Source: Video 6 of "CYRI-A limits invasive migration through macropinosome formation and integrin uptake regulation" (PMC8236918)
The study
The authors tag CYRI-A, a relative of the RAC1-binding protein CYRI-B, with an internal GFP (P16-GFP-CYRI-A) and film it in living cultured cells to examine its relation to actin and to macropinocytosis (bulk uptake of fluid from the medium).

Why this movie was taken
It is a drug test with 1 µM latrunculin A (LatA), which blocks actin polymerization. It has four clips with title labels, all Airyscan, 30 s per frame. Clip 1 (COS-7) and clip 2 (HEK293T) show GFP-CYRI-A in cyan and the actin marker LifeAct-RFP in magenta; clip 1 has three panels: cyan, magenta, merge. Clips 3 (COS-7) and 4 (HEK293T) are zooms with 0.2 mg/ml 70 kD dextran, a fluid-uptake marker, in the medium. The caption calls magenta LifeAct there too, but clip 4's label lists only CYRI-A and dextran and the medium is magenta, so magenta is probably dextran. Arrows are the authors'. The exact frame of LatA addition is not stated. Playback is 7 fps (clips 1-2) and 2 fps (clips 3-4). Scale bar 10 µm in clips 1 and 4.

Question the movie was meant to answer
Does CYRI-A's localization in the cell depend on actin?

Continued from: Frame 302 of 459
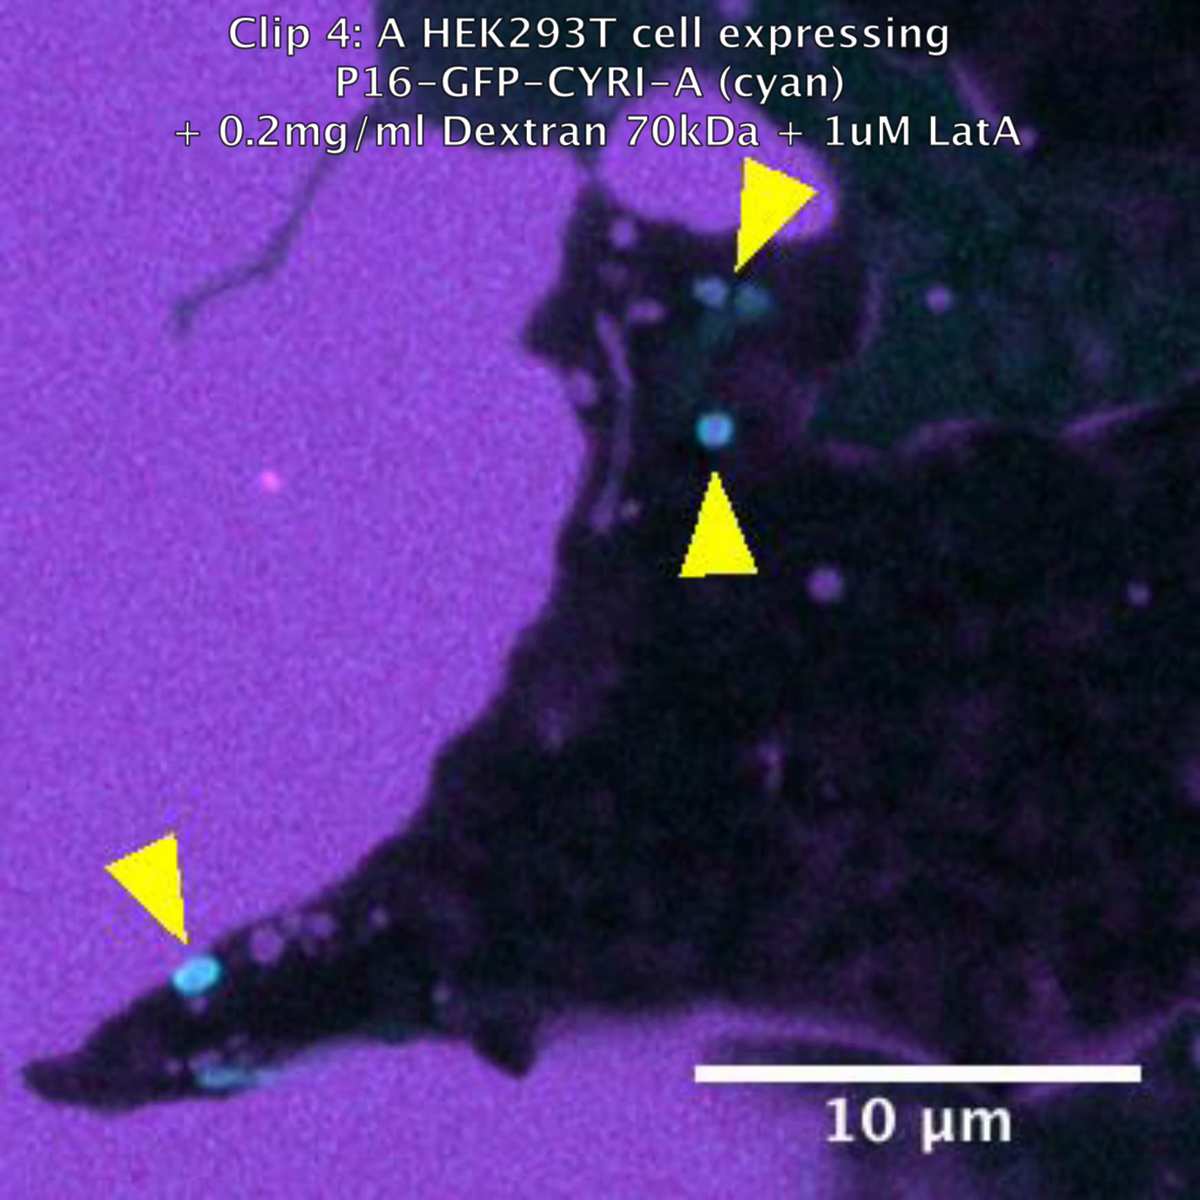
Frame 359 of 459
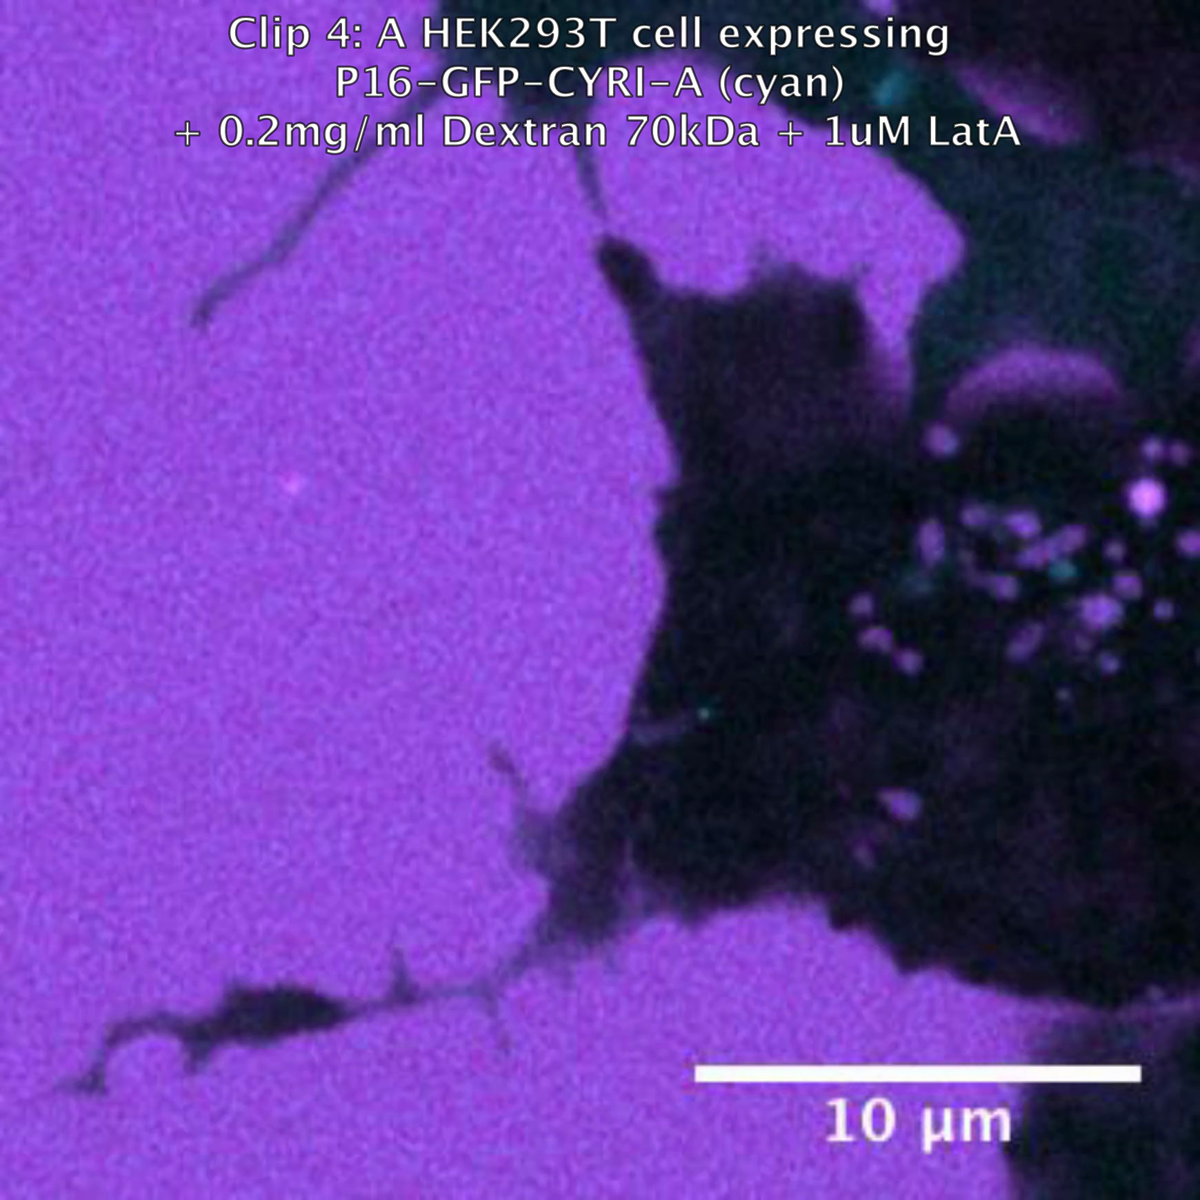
The HEK293T cell now appears to be swallowing fluid and carrying it inward while its edge collapses. Scattered dextran bodies near the margin give way to a cluster of 20 or more vesicles, many at least 4 µm from the open edge, so most are probably closed rather than surface folds. Motors on microtubules, which LatA should spare, could carry them. One vesicle looks brighter than the medium, suggesting fusion or water loss has concentrated its dextran.

CYRI-A still loads transiently: a coated, dextran-positive vesicle about 0.7 µm across appears near the lower margin, then another at the extension's base, and neither coat lasts to the next view. Only faint CYRI-A patches in the cluster and a spot tipping a thin tubule remain. Mature vesicles thus mostly lack CYRI-A.

The long tubule is quickly replaced by short bodies, weakening my idea that it could not pinch off. The lower extension thins to a beaded strand and the gap beside the neighbour widens, fitting cortical failure, though residual actin remains possible.

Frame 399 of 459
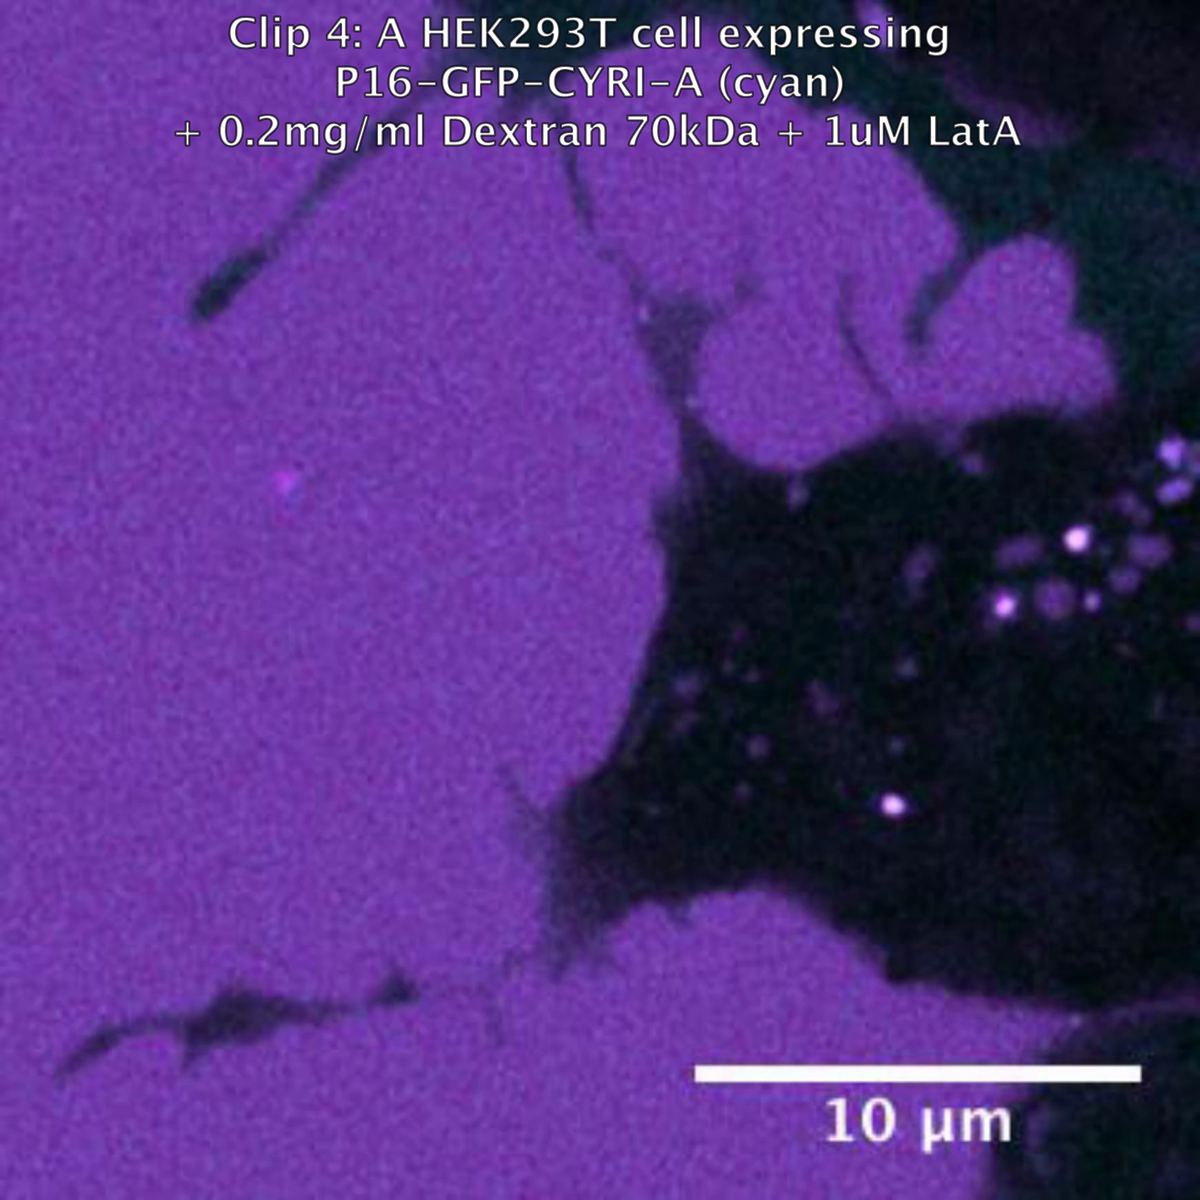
CYRI-A again coats fluid-filled vesicles under LatA while the HEK293T cell pulls away from its neighbour. First a sharp CYRI-A ring about 1 µm across appears among the dextran vesicles deep in the cell, its lumen at nearly 80% of the medium's signal, and is gone 30 s later. A tubule-like body then lights up at the base of the lower extension. Next, a coated oval about 1.3 µm long and containing dextran appears exactly where the last contact is parting. One time point later a coated dextran vesicle with a small bud lies about 1 µm further in, probably the same body being taken up; after that only uncoated dextran vesicles remain nearby. A curved streak and a dextran-containing patch flicker later.

The thin upper sheet withdraws about 4 µm, leaving strands probably held by adhesions, and the fluid pocket between the cells opens into the medium. Slack membrane at such sites may fold inward, as in suspended epithelial cells lacking cortical actin (PMC11542918). Several dextran vesicles clearly outshine the medium, itself dimmed probably by bleaching, which supports closed compartments concentrating their contents. Most lack CYRI-A, yet the deep ring shows that it is not confined to membrane at the surface. Residual unlabelled actin remains possible.

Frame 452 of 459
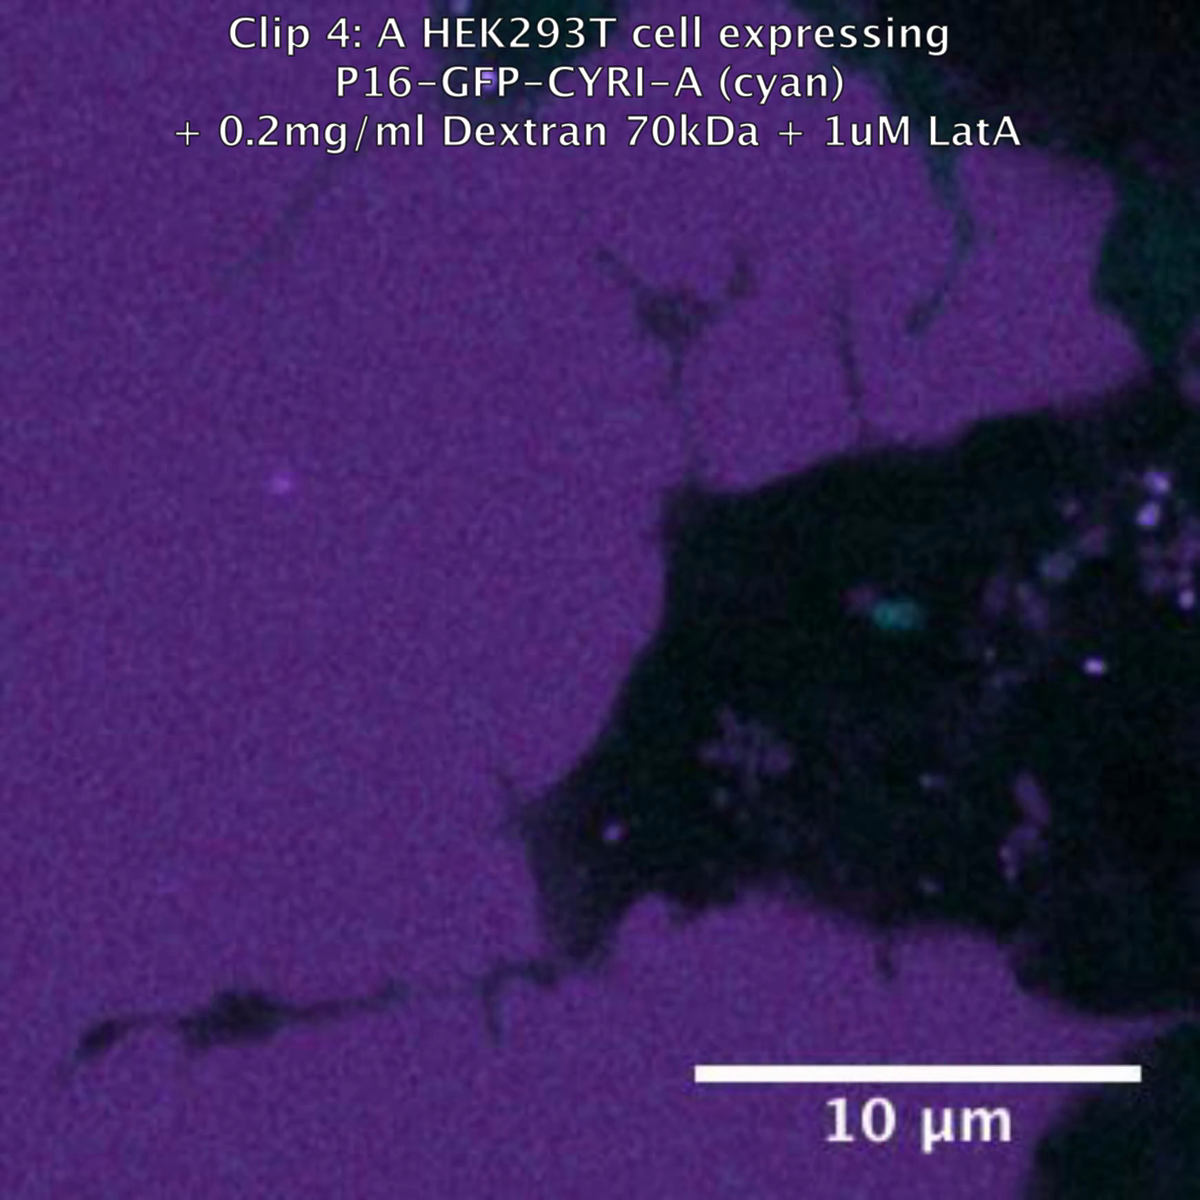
Under LatA, CYRI-A keeps making brief visits to membranes even though the HEK293T cell's collapse has nearly stalled. A faint patch appears early on. A curved CYRI-A body then shows up about 5 µm from the upper edge, and by the next time point it is a compact, much brighter oval in the same place, with dextran at about half the medium's level; it then vanishes. Further coats flicker for a time point or two within the dextran cluster, a patch with a thin tail appears deeper, and finally an oval about 1 µm long lights up beside a small dextran vesicle, with little dextran of its own. Visits thus last up to about a minute, and some involve fluid-filled membrane while others could be different endosomes. Their depth weakens my idea that slack membrane at retracting contacts is the main site.

The dextran vesicles still crowd inward and form short tubules and a few hollow-looking rings, mostly without CYRI-A. They become smaller and dimmer, perhaps by shrinkage, but bleaching dims the medium too. The margin gives up only about 1 µm as remaining strands thin.

Overall, CYRI-A recruitment tolerates LatA, although unlabelled residual actin remains possible in the dextran clips.

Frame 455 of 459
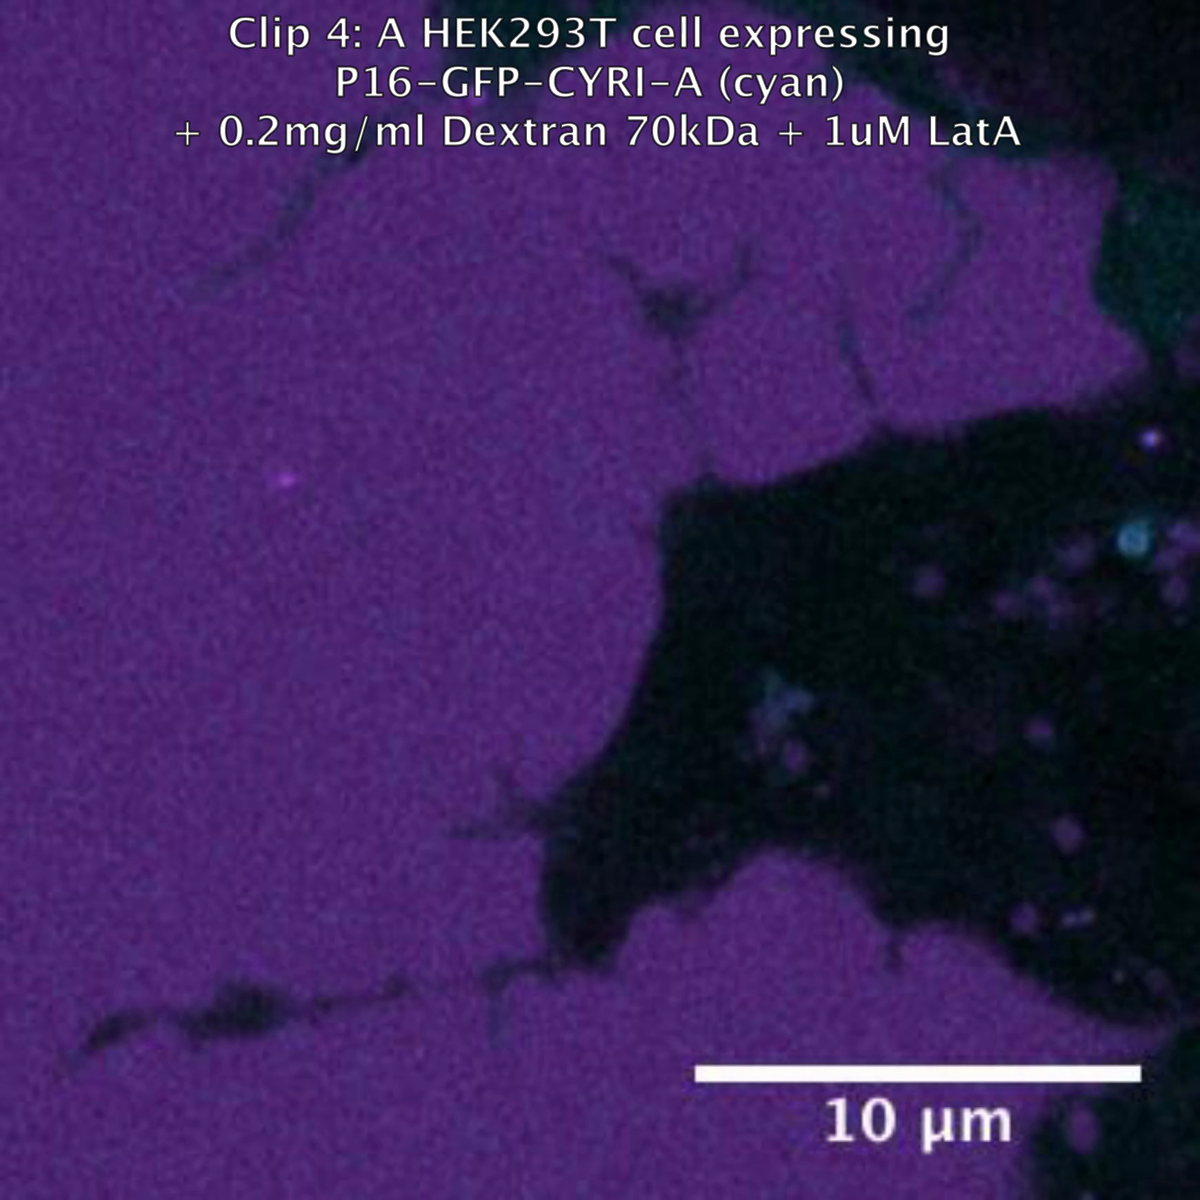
In the HEK293T cell, CYRI-A moves to new membranes in a single step, still under LatA. The oval beside the small dextran vesicle has lost its signal. A sharp CYRI-A ring about 0.8 µm across now sits among the vesicles below the upper edge, and its interior holds dextran at about half the medium's level. It lies close to where two bright, mostly uncoated dextran vesicles were. One of them may have gained CYRI-A, or a different vesicle may have moved into view.

A pale CYRI-A patch also overlaps part of the irregular dextran cluster nearer the open margin, which had little CYRI-A before. If these are the same compartments, CYRI-A can return to older, fluid-filled membrane, perhaps during fusion or sorting. That would fit the ring seen earlier on a vesicle deep in the dextran cluster.

The elongated dextran bodies give way to rounder ones, so the vesicles keep remodelling. The lower margin indents by about 1 µm, so retraction continues locally. Recruitment still tolerates LatA, though residual actin is unseen.

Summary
In untreated cells, other work indicates that active RAC1 drives branched actin to build ruffles and macropinocytic cups, and that CYRI-A binds RAC1 and visits macropinosomes briefly (PMC10212538). Here CYRI-A is mostly cytosolic, with transient membrane coats.

Clip 1 (COS-7): LatA is marked at frames 20–23. By frame 40 most LifeAct structures are gone and the cell has lost about half its area, while a CYRI-A vesicle (26–32) and later spots (36–40) come and go.

Clip 2 (HEK293T): the actin rim persists at 171 s and is gone from most of the margin by 207 s on its clock. CYRI-A spots flash in ruffles before this; rings and spots without visible LifeAct enrichment flash after it (225, 234, 270, 315 s). The cells stay spread.

Clip 3 (COS-7): dextran arrives by frame 119 and the margin collapses by 142. CYRI-A-rich spots, rings and loops, some holding dextran, then come and go at the retracting contact (186–252).

Clip 4 (HEK293T): CYRI-A coats turn over before dextran (260–289). Dextran is present by 292, and brief coats continue to 455, several around dextran, while the margin retracts and dextran vesicles gather inside, mostly uncoated.

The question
Largely answered: CYRI-A does not appear to need visible filamentous actin to reach membranes. The most direct evidence is clip 2, where LifeAct and CYRI-A are seen in the same cells: after the rim is lost, four CYRI-A bodies appear with LifeAct no higher than in the cytosol. Clip 1 agrees, although some bundles remain nearby. In clips 3 and 4 new coats keep forming in the presumed presence of LatA (186, 226, 302, 359, 362, 375, 425, 455), several around dextran.

Clips 3 and 4 lack an actin marker, LifeAct may miss fine filaments, and in clip 4 coats were already forming before dextran. LatA may still weaken recruitment: in clip 2 bright spots appear in about 10 of 20 time points before the collapse and 4 of 20 after, and are dimmer. That is one recording, and focus may have changed, so a dependence of frequency or strength on actin remains open.

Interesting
1. CYRI-A concentrates repeatedly at parting cell contacts (186–252, 372–375). Slack, folding membrane or local RAC1 activity could recruit it. The hotspot is clear, the cause a guess. Test: image a RAC1 activity sensor and a membrane marker with CYRI-A, then use RAC1-binding mutants or acute RAC1 inhibition.

2. HEK293T cells accumulate dextran vesicles far from the edge under LatA (359–455), some brighter than the medium (399), and a coated, dextran-filled body seems to move about 1 µm inward from a parting contact (372–375). Uptake may not need new actin assembly; in suspended epithelial cells, actin loss itself provokes an uptake resembling macropinocytosis (PMC11542918). I am fairly confident that some vesicles are closed, less so about their origin, since some could have formed before actin was lost. Test: add dextran after confirmed actin loss, wash it out, quench surface signal, and inhibit dynamin.

3. CYRI-A may return to older dextran compartments (362, 455), perhaps during fusion or sorting, rather than marking only new ones. Confidence is low because vesicles could not be tracked. Test: pulse-chase dextran with fast volumetric imaging and RAB5 or RAB7 markers.

